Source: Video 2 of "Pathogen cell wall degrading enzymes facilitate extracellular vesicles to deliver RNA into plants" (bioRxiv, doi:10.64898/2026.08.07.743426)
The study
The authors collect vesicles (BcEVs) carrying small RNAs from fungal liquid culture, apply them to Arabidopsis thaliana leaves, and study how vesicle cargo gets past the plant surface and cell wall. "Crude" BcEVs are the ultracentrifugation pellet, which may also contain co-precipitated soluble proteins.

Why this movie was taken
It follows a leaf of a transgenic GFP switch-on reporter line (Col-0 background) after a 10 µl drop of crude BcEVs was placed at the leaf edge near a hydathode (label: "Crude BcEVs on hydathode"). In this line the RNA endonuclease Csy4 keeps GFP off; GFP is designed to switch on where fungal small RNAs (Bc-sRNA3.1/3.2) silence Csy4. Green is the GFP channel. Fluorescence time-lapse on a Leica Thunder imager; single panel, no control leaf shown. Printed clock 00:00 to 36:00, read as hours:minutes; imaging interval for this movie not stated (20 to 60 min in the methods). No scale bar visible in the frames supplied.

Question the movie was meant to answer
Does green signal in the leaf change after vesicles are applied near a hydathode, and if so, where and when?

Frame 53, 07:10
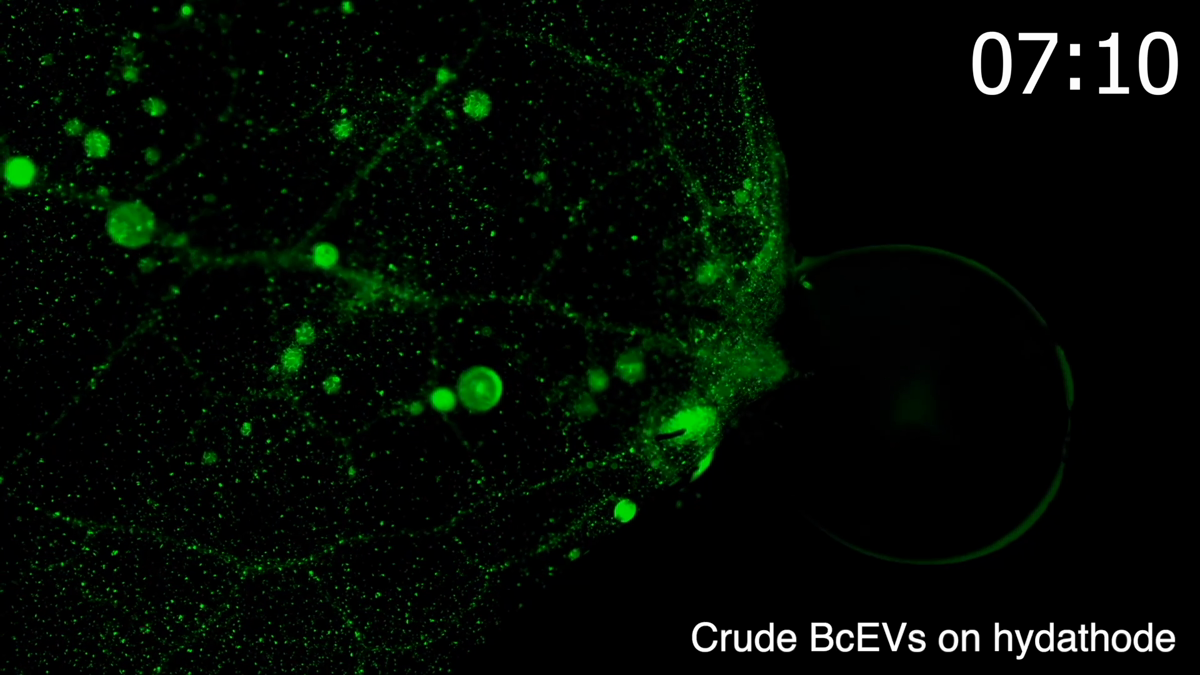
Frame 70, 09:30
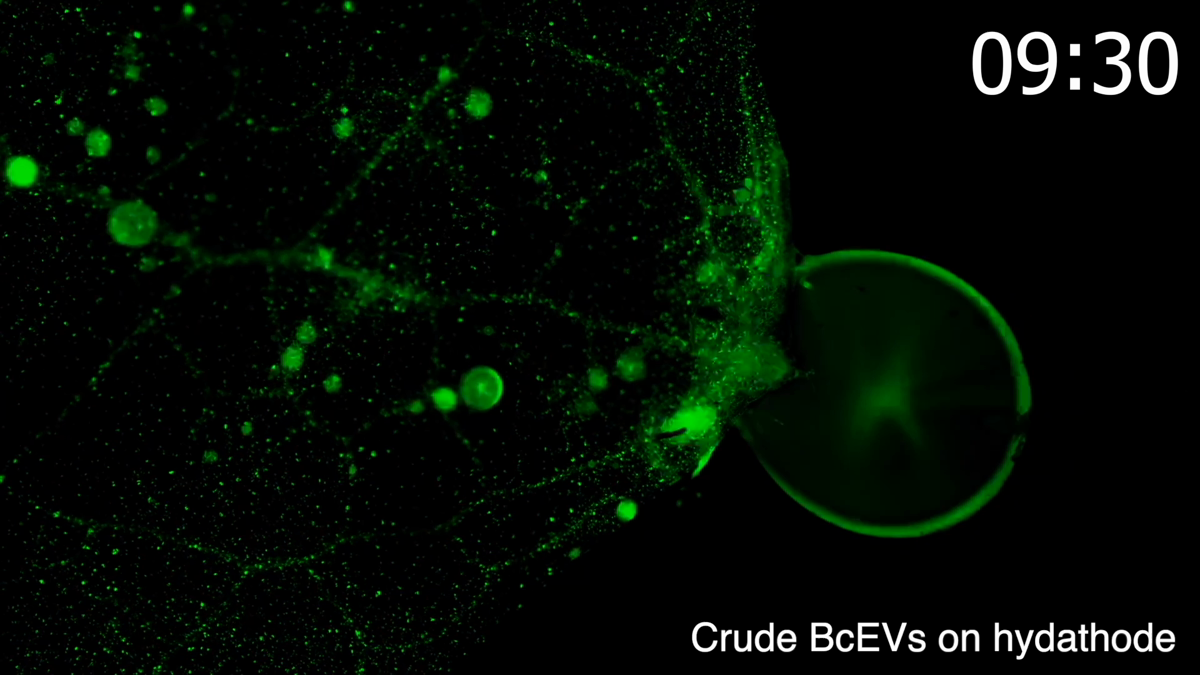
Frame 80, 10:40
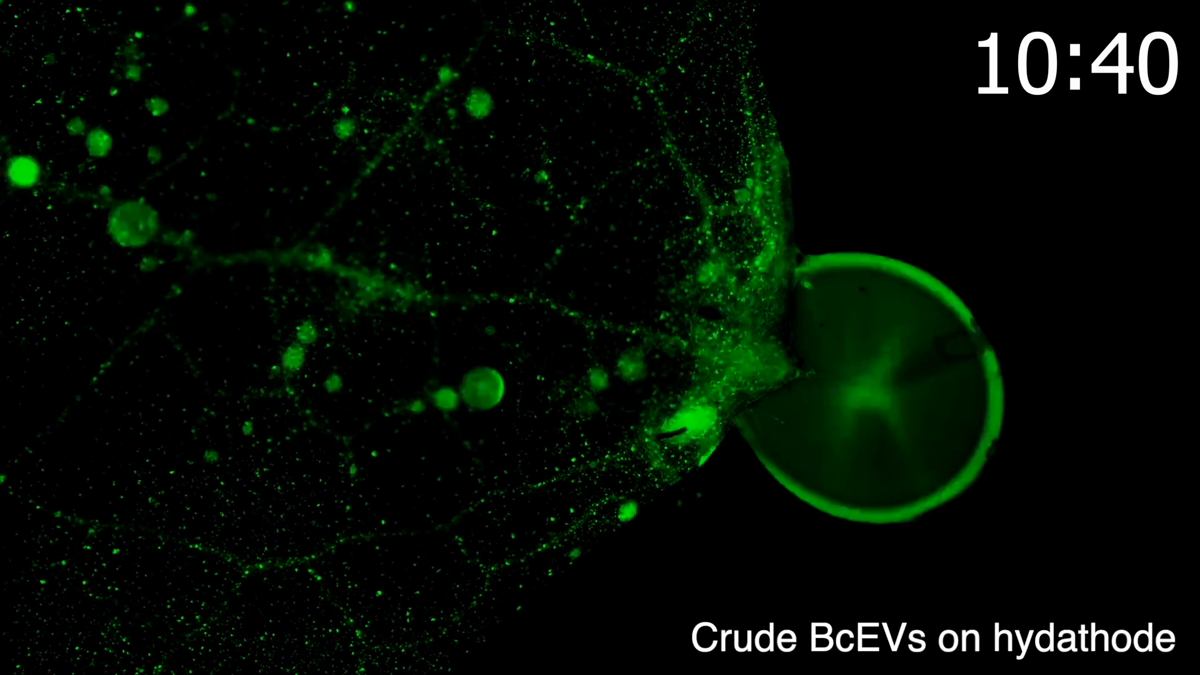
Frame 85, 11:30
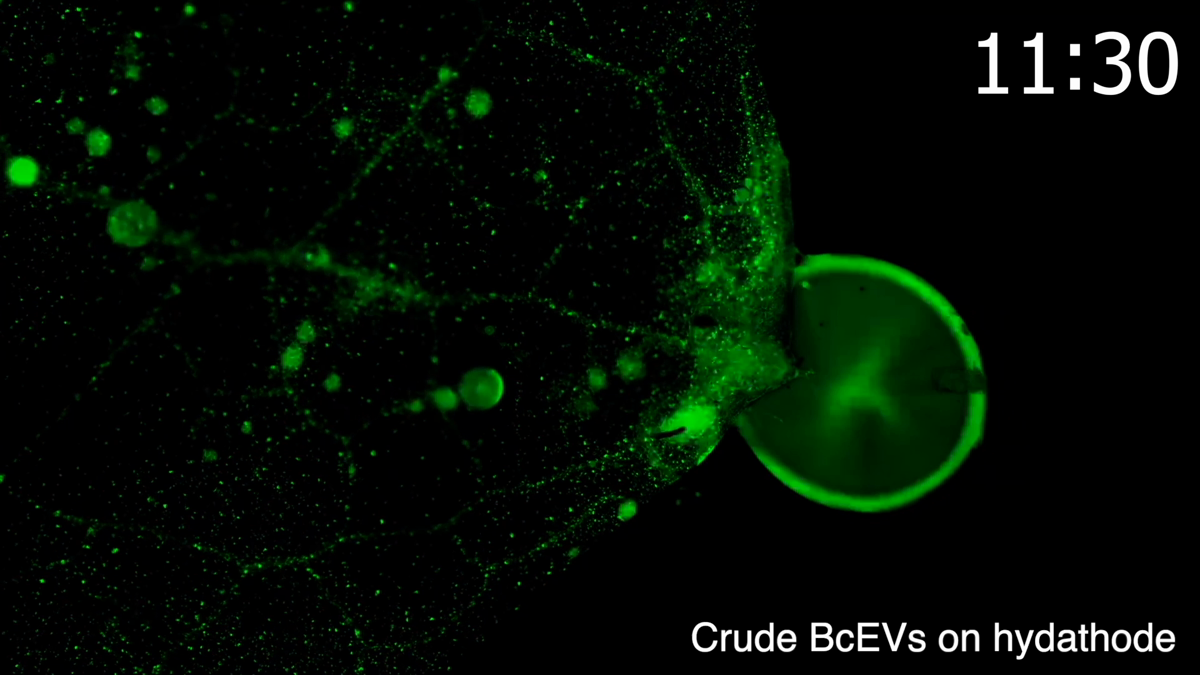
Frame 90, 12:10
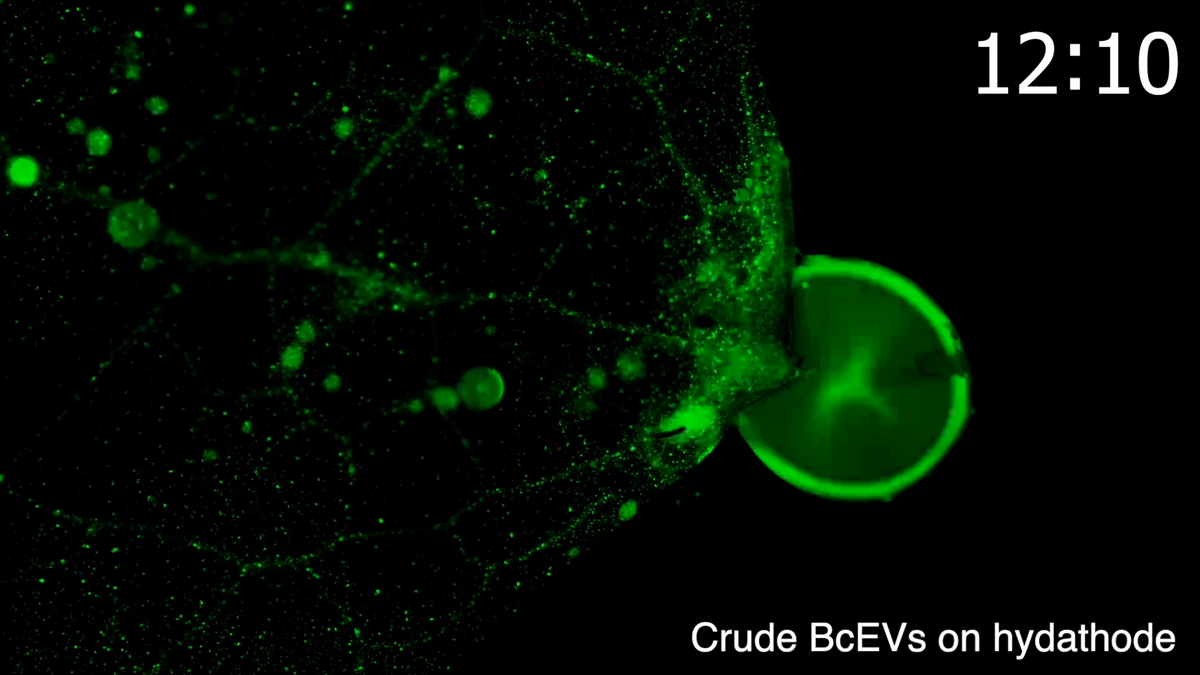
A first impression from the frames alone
Diffuse glow builds at the hydathode under the drop, survives loss of the bath and advances into the blade. The frames show a haze growing over hours in the tooth and upper margin. It does not vanish when the drop goes between 17:20 and 17:40, and it spreads inward to a peak near 19:50 before partly fading. Established knowledge: hydathode pores bypass the cuticle, and the reporter should lag because existing Csy4 must decay. Inference: cells behind the pores may be switching on GFP, perhaps with a silencing signal moving from cell to cell. The main rival is concentrated fluorescent crude liquid drawn through air spaces, because the fastest spread follows the bath collapse and the glow declines after drying. No cell outlines are resolved.

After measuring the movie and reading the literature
Part of the hydathode glow is likely liquid
In one leaf, the edge slowly brightens after fungal vesicles are placed at a water pore, but one patch behind the pore loses nearly half of its added brightness within about 20 minutes as the last liquid dries, so that part is more likely drop liquid than newly made reporter protein.

Hydathodes are open water pores at leaf teeth, leading to a cavity joined to the xylem; droplets can be drawn back in (PMC12233906). Is the green glow that builds there under crude Botrytis vesicles the plant switching on GFP, or the drop itself? The deciding tests (mock drop, non-reporter leaf, sRNA-free vesicles, tracer, confocal) do not exist for this single leaf and cannot be run from the movie.

The glow is real. The tooth climbs from 34 to 150 grey levels by 19:50 and the blade behind it from 8 to 131. When the pond vanishes at frames 128-129, the tooth loses 15 units but the margin and blade do not, so the glow is not just light from the pond. The rise begins before frame 53.

What follows changes part of the reading. After the pond collapses, the remaining liquid brightens, coats the margin and spreads as a film. Between 20:10 and 20:30 the pre-set blade ROI loses 43% of its gain, and the patch within it 48%, mostly in one 10-minute step; neighbouring blade is unchanged. GFP turnover is far slower. The simplest inference is liquid leaving, whether a film or filled air spaces; collapse of GFP-positive cells is less likely but not excluded.

The claim stops at that patch. Of five near ROIs, one loses heavily, tooth and tip lose 11-13%, and the upper margin and next band lose 2% or nothing. Slope breaks at 7.5-12 h in tooth, margin and blade overlap those of 4 of 6 teeth in Video S1, which had no edge drop. That favours some reporter signal. Before collapse the glow tracks drop concentration and time equally well, so that test is neutral.

Residual glow fades over 15 h while bands farther in peak later or keep rising at 36 h, as do veins. GFP is plausible there but not demonstrated. In S1, 2 of the 4 brightening teeth later fall to 58-71% of peak, whereas 4 of 4 blade spots keep at least 92%; unexplained.

The source paper shows this leaf in Figs 1C and S10C and infers hydathode entry from GFP activation and vein spread. It shows the bright tooth at 18 hpt, then jumps to 27, missing the loss. Its buffer and D08_H24 controls are whole-leaf.

Verdict: observation confirmed; reporter interpretation partly supported. What is new is narrow: the 18-20 h brightness just behind the tooth should not be read as GFP alone.

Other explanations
(a) Reporter GFP alone, everywhere including the patch: about 8%. For: right line, right hours, breaks at 7.5-12 h, 4 of 6 S1 teeth, upper margin showing almost no sudden loss. Against: GFP turnover does not remove 41% of a patch's brightness in about 10 min (established knowledge).
(b) Sudden collapse or death of GFP-positive cells in the patch as it dries: about 8%. For: bounded loss, changed fine pattern (correlation 0.62). Against: margin film and bridge thin at the same time.
(c) Liquid or dried deposit alone, no GFP: about 25%. For: no edge-drop control. Against: late vein and outer-tissue rise; whole-leaf specificity controls in Fig. S9.
(d) Light scattered from the bright drop: real but small, the 14.6-unit tooth fall at 128-129; cannot explain the rise after collapse.
(e) Focus, display or leaf movement: contributes early and to shared steps at 57-58 and 109-110; does not explain the local loss at 149-150.

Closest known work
Nearest: the source preprint itself (opened), which shows the glowing tooth and infers hydathode entry. Left as new: the sudden local loss, and so the warning that part of the 18-20 h brightness may be liquid.
PMC10766185 (passages opened): same reporter switched on by living B. cinerea, clear rise after 24 hpi, no signal in infected wild-type; no vesicle drop, and no hydathode in the passages found.
PMC12233906 (passages opened): hydathode water pores open to a cavity joined to xylem, and guttation droplets are re-taken up when humidity drops; same liquid-entry principle, but bacteria.
PMC12445830 (passage opened): names hydathodes, trichomes and stomata as foliar water uptake routes; barley and potato, no RNA.
PMC10312686 (passages opened): Botrytis vesicle uptake by clathrin-mediated endocytosis; cellular step, no hydathode passage returned.

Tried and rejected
Circle fits failed once the leaf cut the drop (frame 75 and from 112), so frames 49-107 without 75 were used. Total drop brightness is not conserved because of black clipping and saturation, so no mass balance. Correlation with drop concentration did not beat correlation with time. A sqrt-time front test was not run, because film spread and drying dominate. Onset fits were poor for 2 of 4 S1 spots (breaks 32-36 h) and gave no late rise in 2 of 6 teeth. Upper margin and next band did not show the sudden loss, so the liquid claim was narrowed to the blade patch. Literature searches found no paper on vesicle or small-RNA entry through hydathodes; a limited search.

